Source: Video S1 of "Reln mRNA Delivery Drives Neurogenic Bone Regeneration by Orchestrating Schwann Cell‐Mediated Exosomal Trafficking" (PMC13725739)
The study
The authors examine how Schwann cells, the glia of peripheral nerves, communicate with mesenchymal stem cells during bone healing in mice. They also build PEI-coated mesoporous silica nanoparticles (MSNs, about 125 nm dry diameter) carrying Cas9 mRNA and guide RNA, intended to switch on the Reln gene in Schwann cells.

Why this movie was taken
It is part of the test of the carrier in culture. RNA-loaded MSNs were added to the medium of cultured Schwann cells. Green, labelled MSN-FITC, is the nanoparticles; blue, labelled Live cell, is a live-cell dye (probably Calcein Violet 450 AM, listed in the reagents). It is a single panel. The printed scale bar is 10 µm in the first frame and 5 µm in the last, so the magnification changes. A white arrowhead is present in the last frame; its meaning is not explained. No clock is printed, and the paper does not say whether the movie is a time-lapse or a tour through one image stack, nor the frame interval.

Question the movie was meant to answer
Where are the nanoparticles relative to the cell, and does this change during the movie?

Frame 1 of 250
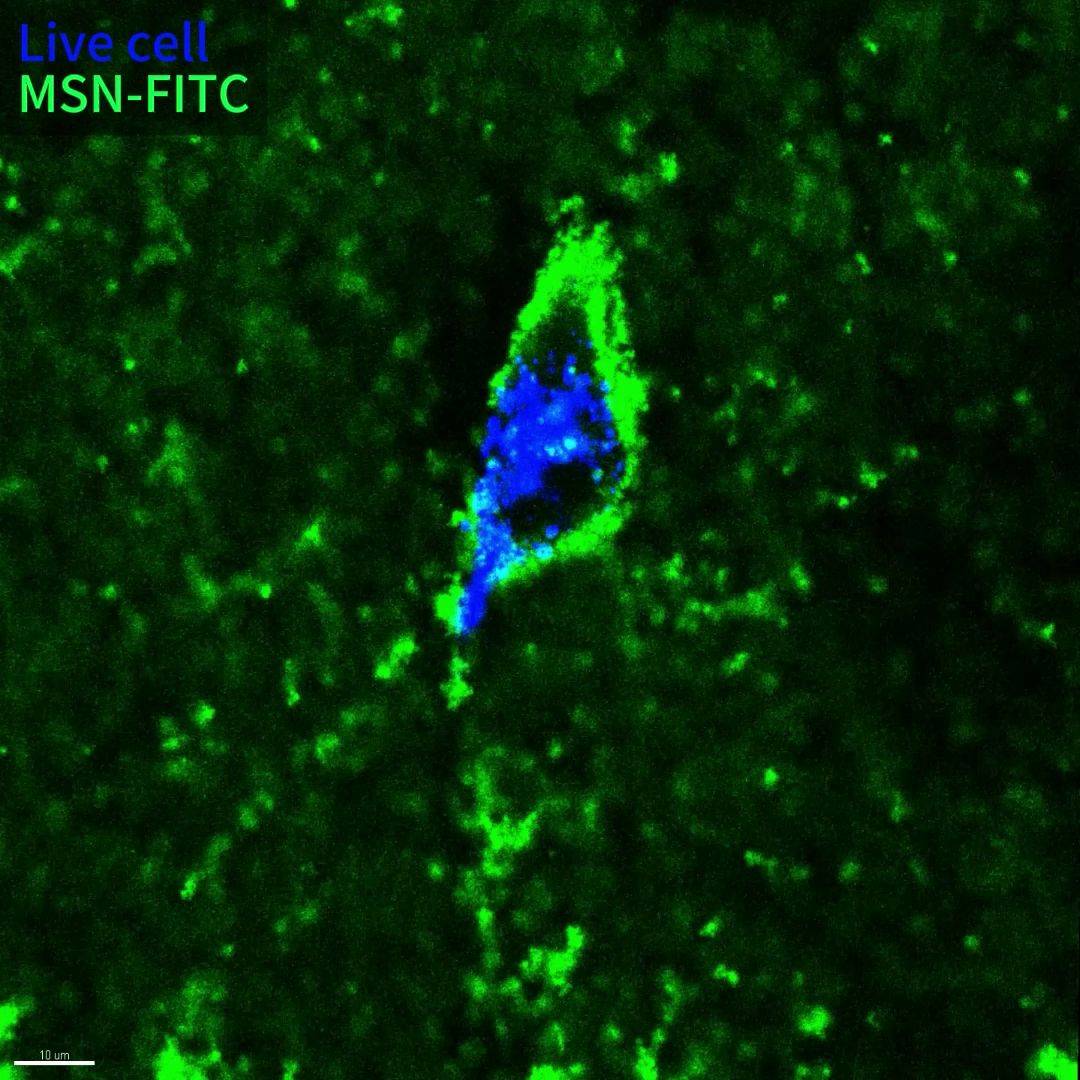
A cultured Schwann cell is meeting nanoparticles built to carry Cas9 mRNA and guide RNA. The PEI coat is positively charged, and in other cells such particles stick to negatively charged surface proteoglycans and are then taken up by endocytosis. The RNA must escape the endosome into the cytosol, where ribosomes can translate the Cas9 mRNA; the resulting protein and guide then act on Reln in the nucleus. The movie probes only the early part of this route, binding and entry, because FITC marks the carrier rather than the RNA or its activity.

At present most cell-associated MSN-FITC lies along the boundary of the elongated, roughly 50 µm cell, as a thick, uneven rim consistent with particles adsorbed on the membrane. Clumps several micrometres across lie around it, far larger than single 125 nm particles, so the carriers have probably aggregated or settled on the dish. Retained live dye suggests active esterases and an intact membrane, if it is calcein. The dye is granular and leaves a dark hollow, perhaps the nucleus or a vacuole, though calcein often enters nuclei. A few spots within the cell body and near its narrow process carry both signals; these could be internalised particles, but one view cannot exclude particles above or below the cytoplasm.

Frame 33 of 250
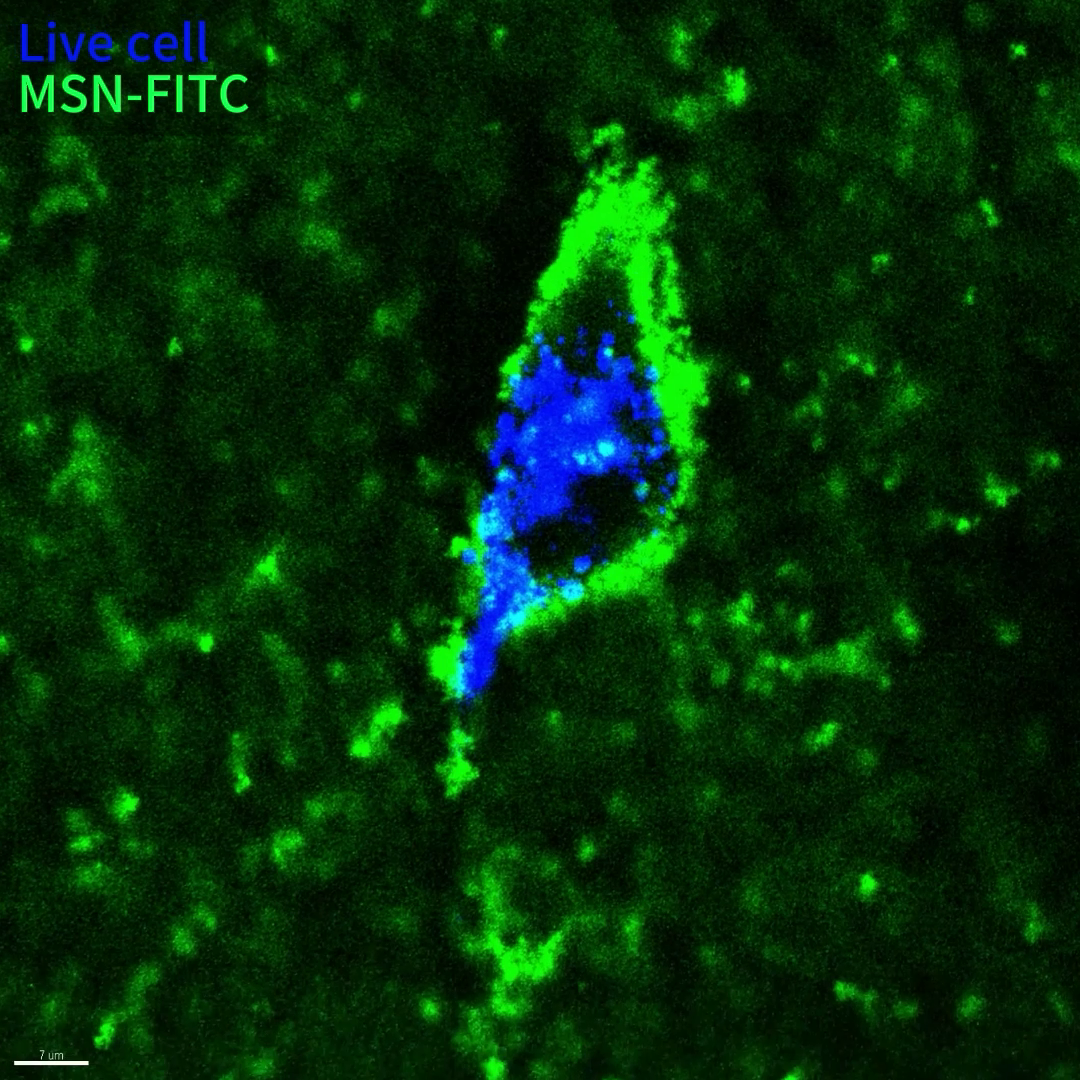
The Schwann cell and its particle coat show no detectable biological change over this interval. The cell looks larger only because the view has been magnified about 1.3-fold, and against the scale bar it keeps its length of roughly 50 µm. MSN-FITC still forms the same uneven rim, thickest at the broad end and along one flank, and the dark hollow and individual double-signal spots near it and at the base of the process keep their arrangement. No particles can be seen crossing from the rim into the dye-filled cytoplasm.

The surrounding clumps also keep their pattern. That fits carriers stuck to the dish, but in other live cells, endosomes usually shift within seconds to minutes as motors pull them along microtubules. Such complete stillness, down to small spots inside the cell outline, suggests that these frames enlarge a single recorded moment, or cover very little time. They therefore say nothing yet about uptake rate, and the double-signal spots remain only candidates for internalised carriers.

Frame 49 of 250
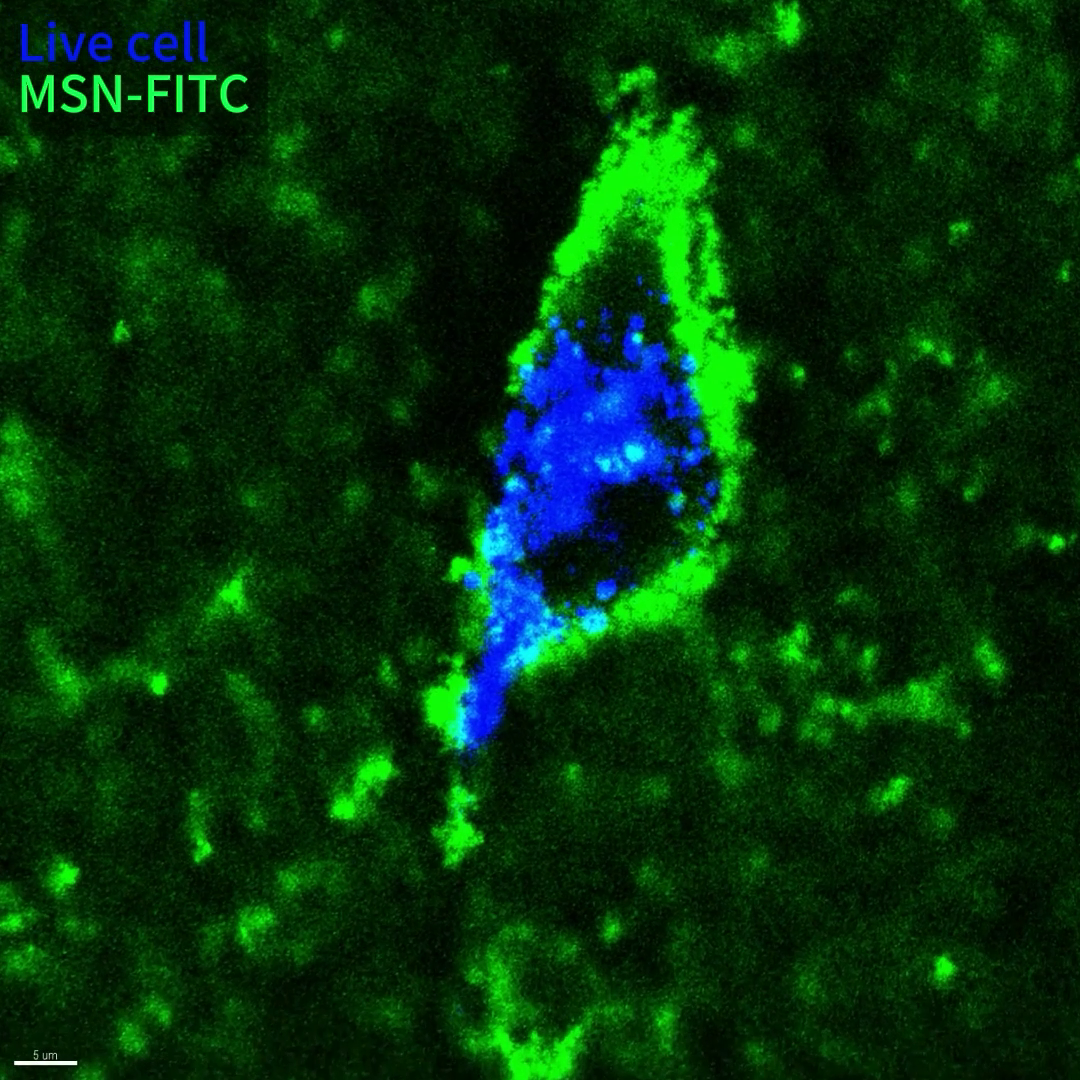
The Schwann cell again shows no detectable uptake or movement. Its apparent growth, about 1.2-fold, matches the scale bar, and the rim, hollow and individual double-signal spots keep their relative positions. This strengthens the reading that one recorded moment is being enlarged.

The closer view does refine where the carriers sit. Along the thicker flank the MSN-FITC rim is roughly 4 µm wide, far more than a single layer of 125 nm particles would give even after optical blur. The carriers have probably piled up on the membrane, or coat a sloping or folded surface; some could also lie just beneath it. At the broad end, several micrometres of dye-poor space separate the rim from the granular dye, so my earlier phrase "dye-filled cytoplasm" was too strong: the dye does not mark the cell edge. The double-signal spots, about 1–2 µm across, would suit carrier-loaded endosomes or lysosomes, but also aggregates above or below the cell.

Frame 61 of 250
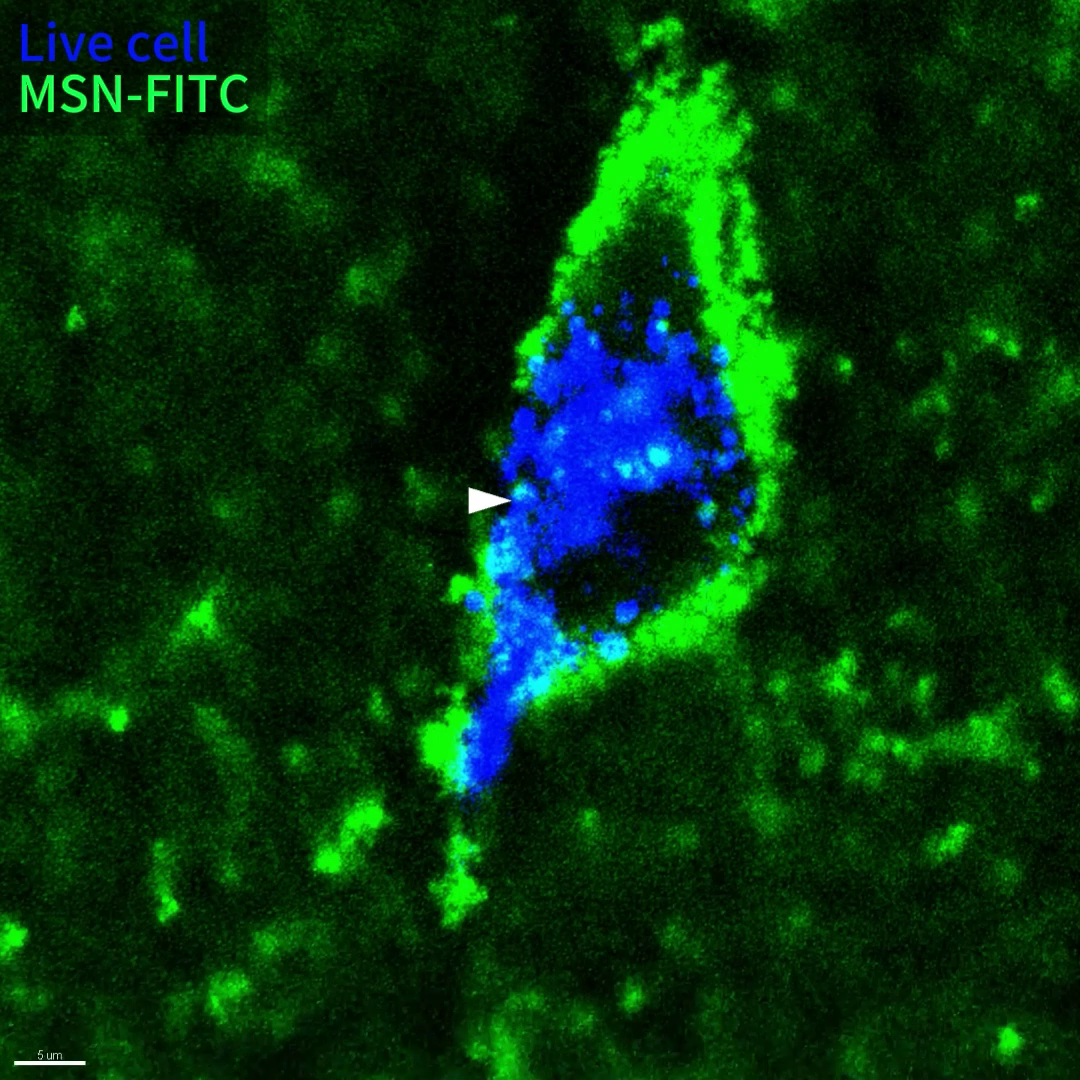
The Schwann cell shows no detectable uptake or transport over this interval: the rim, the hollow and individual double-signal spots keep their arrangement, and the roughly 1.1-fold enlargement matches the scale bar.

An arrowhead now singles out a spot about 1–1.5 µm across, carrying both MSN-FITC and live dye, at the edge of the dye-filled region on the thinly coated flank. The spot was already there before it was marked, so it is not a new entry event. The authors probably chose it as a candidate site of carrier entry. A small cluster in an endosome just under the membrane would look like this, but so would one stuck on the surface or in a membrane fold. The sparse coat here may reflect weaker binding, local uptake or membrane outside the focal plane. FITC also dims at acidic pH, so carriers already in late endosomes or lysosomes could be under-represented relative to the rim.

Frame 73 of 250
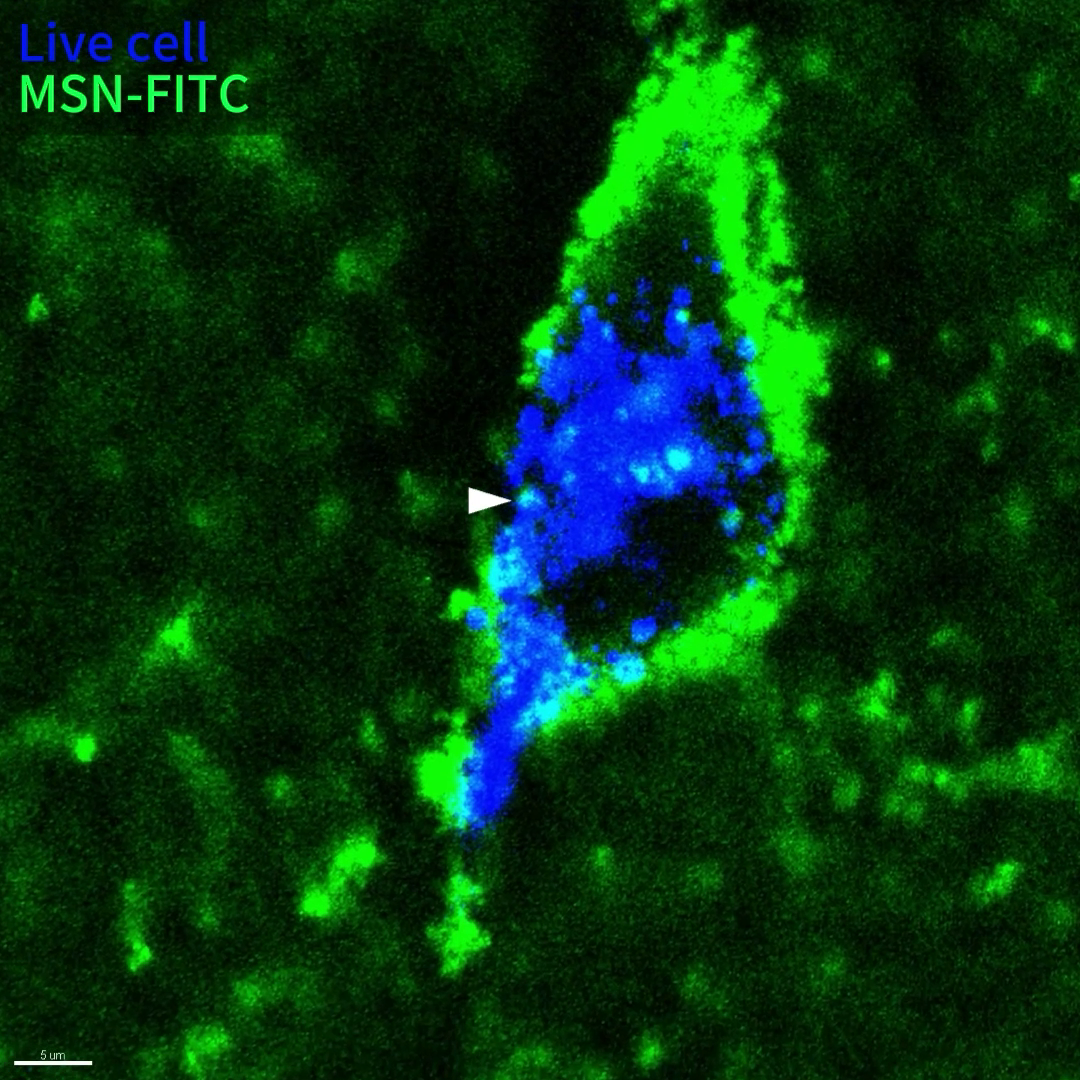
The Schwann cell again shows no detectable uptake or transport: the marked spot, the rim and the other double-signal spots keep their arrangement, and the roughly 1.1-fold enlargement matches the scale bar. The marked spot neither moves inward nor brightens clearly, so it still cannot be called an entry event.

The closer view shows that the live dye partly sits in discrete, rounded bodies about 1 µm across, including isolated ones near the hollow and toward the broad end. These may be vesicles, since in other cells organelles can sequester calcein-type dyes. Only some carry MSN-FITC, while similarly dye-rich neighbours lack it, which argues against simple leakage of dye signal into the FITC channel. One reading is that carriers have reached a subset of endosomes or lysosomes, with acid-dimmed FITC perhaps hiding others. Particles lying above or below dye-filled bodies could still produce the same overlap.

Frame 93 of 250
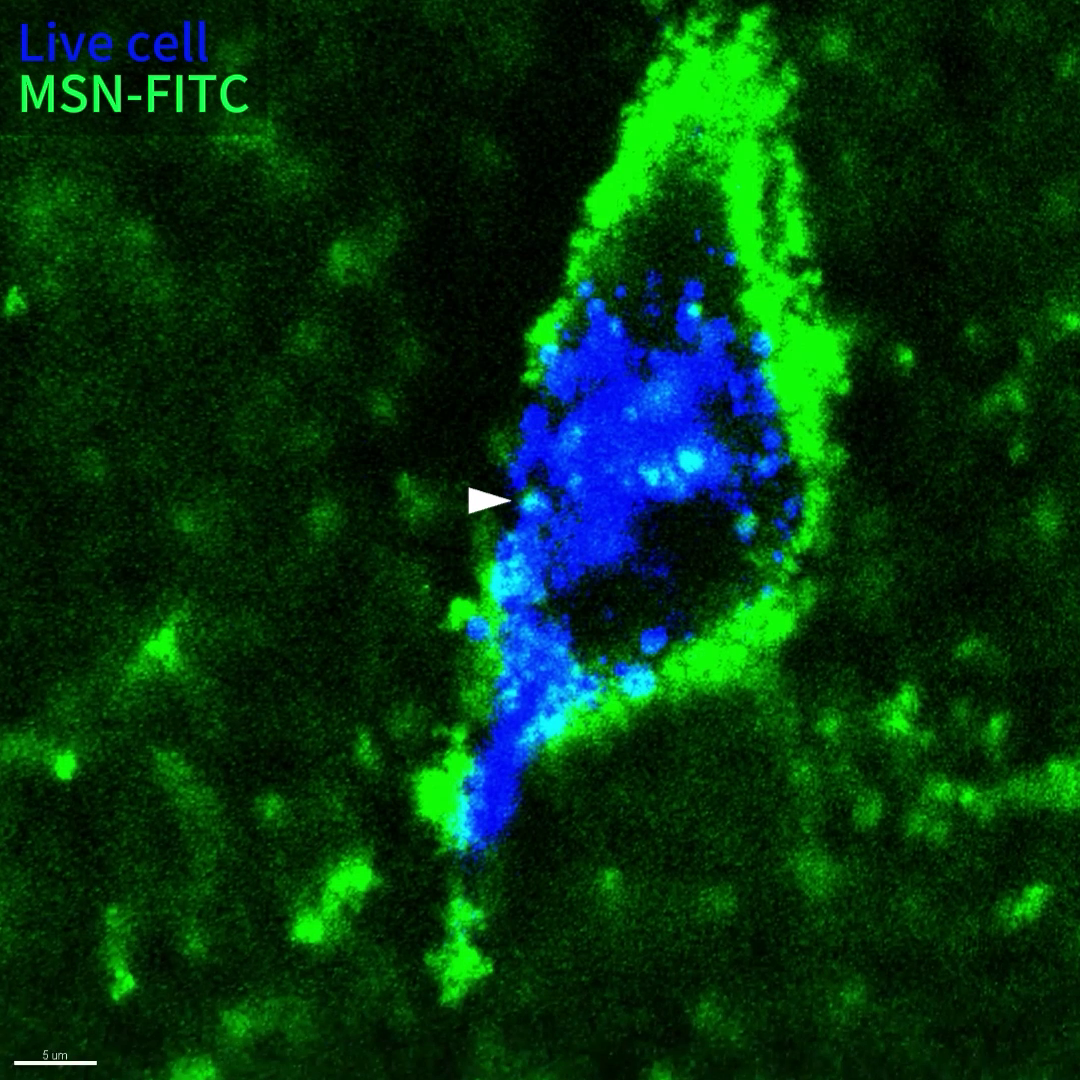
The Schwann cell still shows no detectable uptake or carrier transport: the marked spot, the rim and the other double-signal spots hold their arrangement, and the roughly 1.06-fold enlargement matches the scale bar. This adds no evidence about uptake rate.

The hollow, an elongated area about 14 µm long and 7 µm wide crossed by a few dye granules, contains almost no MSN-FITC, although carriers coat the nearby cell edge heavily. Its carrier signal is only about a third of that in the medium beside the cell, so the cell probably fills the depth of focus there. If the hollow is the nucleus, that absence is expected: particles of 125 nm are too large for intact nuclear pores, and the design needs only the Cas9 protein and guide RNA to reach Reln. A large vacuole remains possible. The low FITC there also suggests that no continuous, bright coat from above or below is blurring into this plane. That modestly favours the compact double-signal spots lying at the level of the cell body, but isolated surface clumps or membrane folds could still produce them. The broader overlap at the base of the process is less informative, because there the rim directly adjoins the dye.

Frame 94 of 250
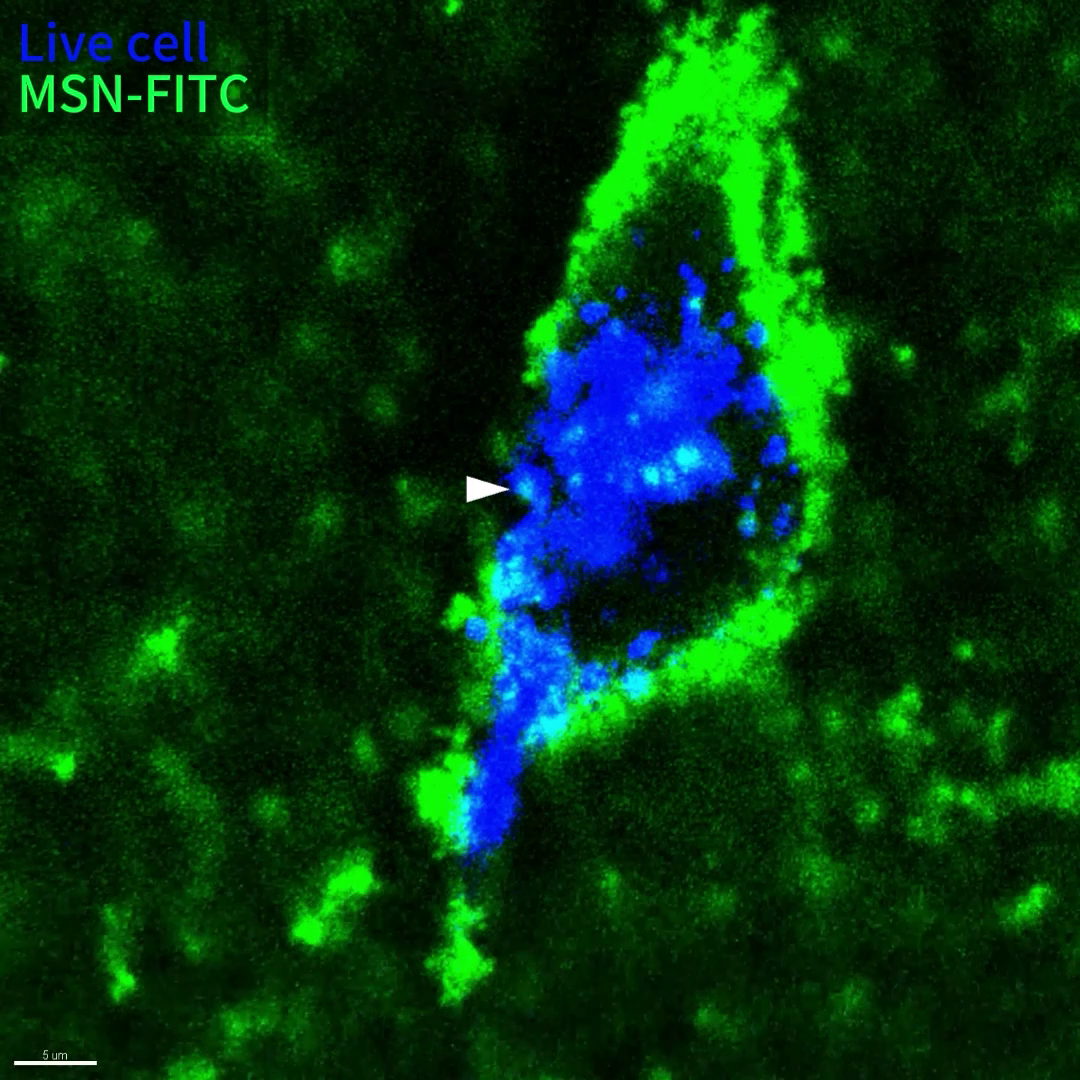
The Schwann cell now rearranges its interior while its particle coat stays put, so this is the first step that looks like real time passing. Dye-filled bodies along the far flank of the hollow shift by about 1–2 µm, and those toward the broad end regroup into a short finger. The MSN-FITC rim and most surrounding clumps keep their shapes, which argues against a focus change. The earlier stillness therefore came from a held image, not from immobile organelles.

Such independent movement supports the dye bodies being vesicles, probably moved by motors or by cytoplasmic flow, though the unknown interval rules out a speed. The marked double-signal spot, if the same one, shifts about 0.7 µm along the cell edge toward the broad end, not inward. Its two signals stay together, as expected for carriers in a vesicle, but a surface cluster on moving membrane also fits. The central double-signal spots barely move, and no carriers visibly leave the rim.

